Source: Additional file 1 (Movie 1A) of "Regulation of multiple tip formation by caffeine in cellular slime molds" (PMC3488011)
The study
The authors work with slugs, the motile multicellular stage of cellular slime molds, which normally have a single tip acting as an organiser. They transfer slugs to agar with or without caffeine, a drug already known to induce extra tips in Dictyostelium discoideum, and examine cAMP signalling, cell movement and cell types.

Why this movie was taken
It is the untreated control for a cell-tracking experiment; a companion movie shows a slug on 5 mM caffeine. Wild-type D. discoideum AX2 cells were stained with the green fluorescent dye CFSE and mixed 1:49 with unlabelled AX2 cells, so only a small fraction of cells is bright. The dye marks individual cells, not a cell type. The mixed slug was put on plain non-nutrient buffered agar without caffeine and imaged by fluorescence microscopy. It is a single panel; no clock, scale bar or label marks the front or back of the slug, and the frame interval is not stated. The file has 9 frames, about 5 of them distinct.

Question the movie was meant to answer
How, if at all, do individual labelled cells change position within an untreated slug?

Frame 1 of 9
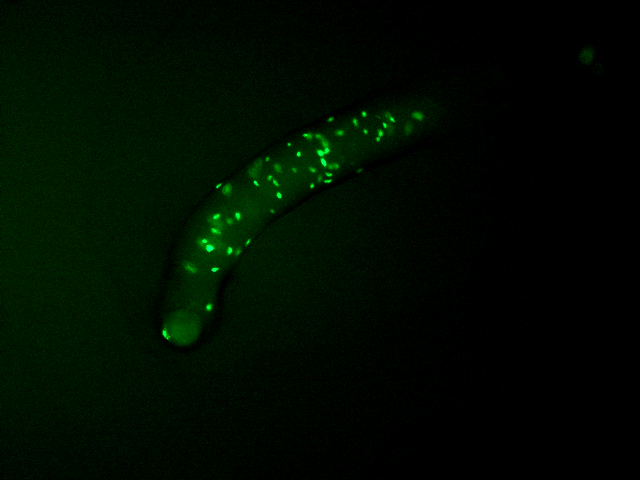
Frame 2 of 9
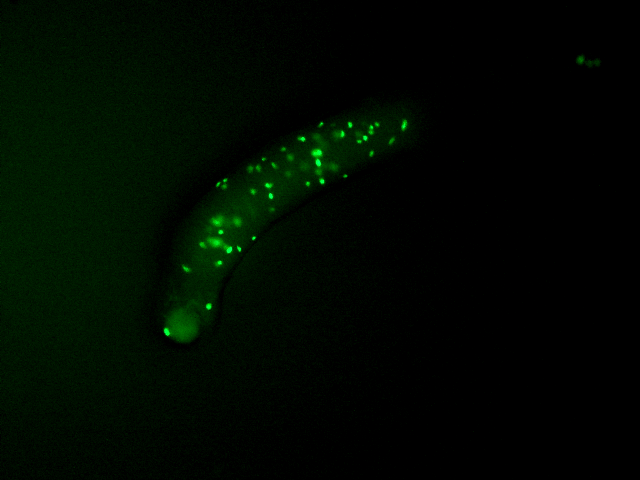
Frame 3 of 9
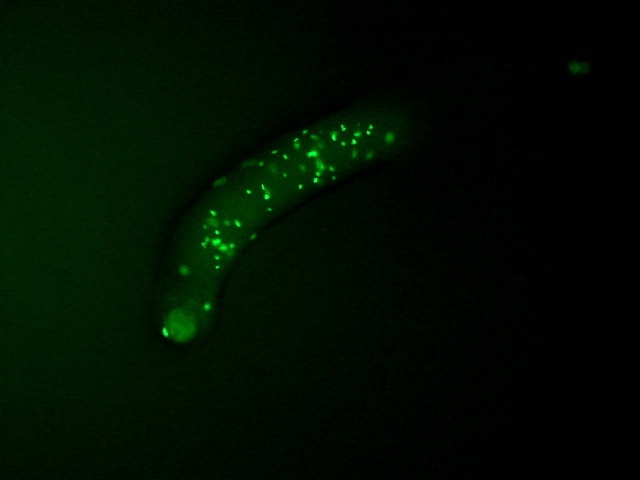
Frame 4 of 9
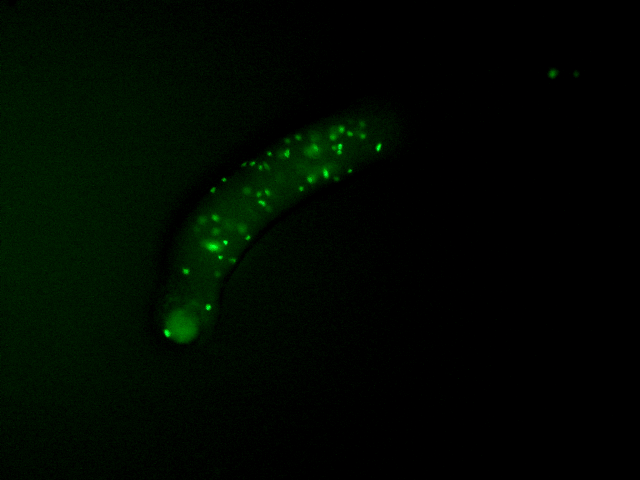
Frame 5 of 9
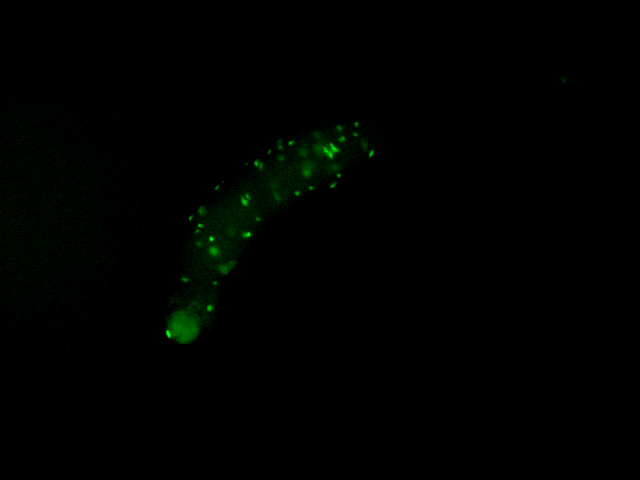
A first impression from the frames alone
Shortening appears concentrated in separate zones: the rear bunches, the mid-body shifts almost as a block, and a second zone compresses behind the anterior cluster. Seen: the central mid-body group (two or three sharp cells) moves steadily forward through frame 4, by an amount similar to inner-flank cells near the labelled band behind it. The outer-flank pair and an inner-flank cell beside the anterior cluster barely move. The label-poor stretch between them narrows proportionally more than the whole slug does. Inference: deformation is not a smooth tail-to-tip gradient, and a block of cells may be pushing into a held anterior region. Such a zone could lie near the prestalk-prespore boundary, but no fate marker was used. Alternatively, central cells may simply slide past slower edge cells, since the edge cells are both farther forward and at the periphery. Matches rest on pattern continuity and are weakest in frame 5.

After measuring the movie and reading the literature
Slug's middle moves forward together, but only briefly
In one untreated slime-mold slug drawing in its tail, 11 of 13 matched mid-body cells moved forward by a similar amount between the first two frames while all 5 matched rear cells moved about twice as far, but this step had mostly gone by the next frame and a separate squeezed zone behind the front cluster remains uncertain.

A slug that stops travelling can draw its tail up towards its front. The first reader proposed separate zones: a bunching rear, a mid-body moving as a block, and a second squeezed zone behind the anterior cluster. What cannot be tested here comes first: there is one untreated slug, no depth and no fate marker, and the direct test of centre against edge cells at the same level was not significant (four against two cells, p=0.20).

I straightened the slug and measured movement by window registration, 27 hand-matched cells, and straight-line distances.

The rear is clear. Spacing between the mid-body band and the last cell falls 23-30% over frames 1-3, against 12% for the slug.

The block is supported for one interval. Between frames 1 and 2, 11 of 13 mid-body cells advanced 6-10 px and 5 of 5 rear cells 17-18. In synthetic slugs of similar image quality, a flat middle with a large jump behind it appeared in 9 of 40 stepped cases and 0 of 80 smooth ones. Against it, hand tracks alone fit a step and a hinge equally and a line only slightly worse, and midline jitter scatters the rear estimates. Between frames 2 and 3 the profile is near graded, and later matches are unreliable.

The second compression zone is unresolved. Of 16 pairs across the label-poor stretch, 13 shorten more than the slug, but they share few cells and the uncertainty (5-36%) includes the slug's own value. Some inner-flank cells moved rearward, perhaps as the bend changed.

The reader's alternative, the centre sliding past slower edges, has some support: central mid-body pairs keep their spacing (median 0%, 20 pairs, wide scatter) while 8 of 8 flank pairs shorten (slope difference p=0.023 over frames 1-3, uncorrected, but 0.096 in frames 1-2). Bending could mimic part of this.

A cell-type boundary is unmarked. The stretch lies 40-50% back; prestalk cells fill about 20% in PMC6345914 and perhaps a third in this paper's Fig 8.

The caffeine slug barely moves, a check on the method and not a repeat. The source paper reports only lost back-to-front movement in caffeine; its Fig 7 shows this slug with arrows, unmeasured. Regional differences in slug cell movement are known; ten searches found no strain map of a shortening slug. This is a modest lead. Confocal tracking of several such slugs with a prespore reporter would decide it.

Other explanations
1. A true second compression zone, with a block pushing into a held front. For: step between s=110 and 165 in frames 1-2; 13 of 16 gap pairs fall more than the slug. Against: pairs share few cells, the interval (-36 to -5%) includes the slug's 12%, rearward inner-flank cells contribute, and it is weak in frames 2-3. Probability 0.25.
2. Bending, tilt or rise out of plane. For: inner-flank cells near the bend shift +5 to +9 px; flank-only shortening on a bending body would look like sliding; later defocus. Against: straight-line distances still show rear shortening, and both inner and outer flank pairs shorten. Probability 0.2.
3. Wrong matches or focus change. For: correlations overlap the null in many windows, frames 3-5 ambiguous. Against: registration and hand tracks agree in frames 1-2, though they use the same images. Probability 0.1.
4. Prestalk-prespore boundary as the location (not exclusive of the above). For: the label-poor gap; Fig 8's control slug shows ecmA-GFP over about the front third by eye, nearer than I first argued. Against: no marker here; gap about 40-50% back, against about 20% prestalk in PMC6345914. Probability about 0.1.

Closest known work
Nearest: PMC6345914 (passages opened): tracked slug cells; prestalk cells (about 20%, anterior) moved rotationally, prespore cells straight, with oscillating speed. Same: motion differs by region. Differs: migrating slugs, no shortening and no axial strain in the passages read. Left as new: one slug's rear-weighted shortening with a briefly common mid-body advance.
PMC6478855 (passages opened): cAMP waves through the prespore zone; no strain map in passages read.
PMC12118998 (passages opened): model of differential motion between cell types; sorting, not contraction.
PMC9300675 (passages opened): calcium bursts with transient whole-slug speed increases.
Ten searches found no strain map of a shortening slug; older tracking work was not reachable.

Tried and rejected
Automatic outlines failed on frame 1. Match-free warp fits improved with more knots, as added freedom must, so were not used as proof. Width measurement was too noisy. Frames 3-5 gave conflicting shifts. The first synthetic test had unrealistically high correlations and was repeated at matched quality. My earlier statement that gap narrowing was only marginal was too flat: most pairs exceed the slug, but not beyond uncertainty. My earlier claim that the centre keeps its spacing rested on two pairs; 20 pairs give a median of 0% with wide scatter.

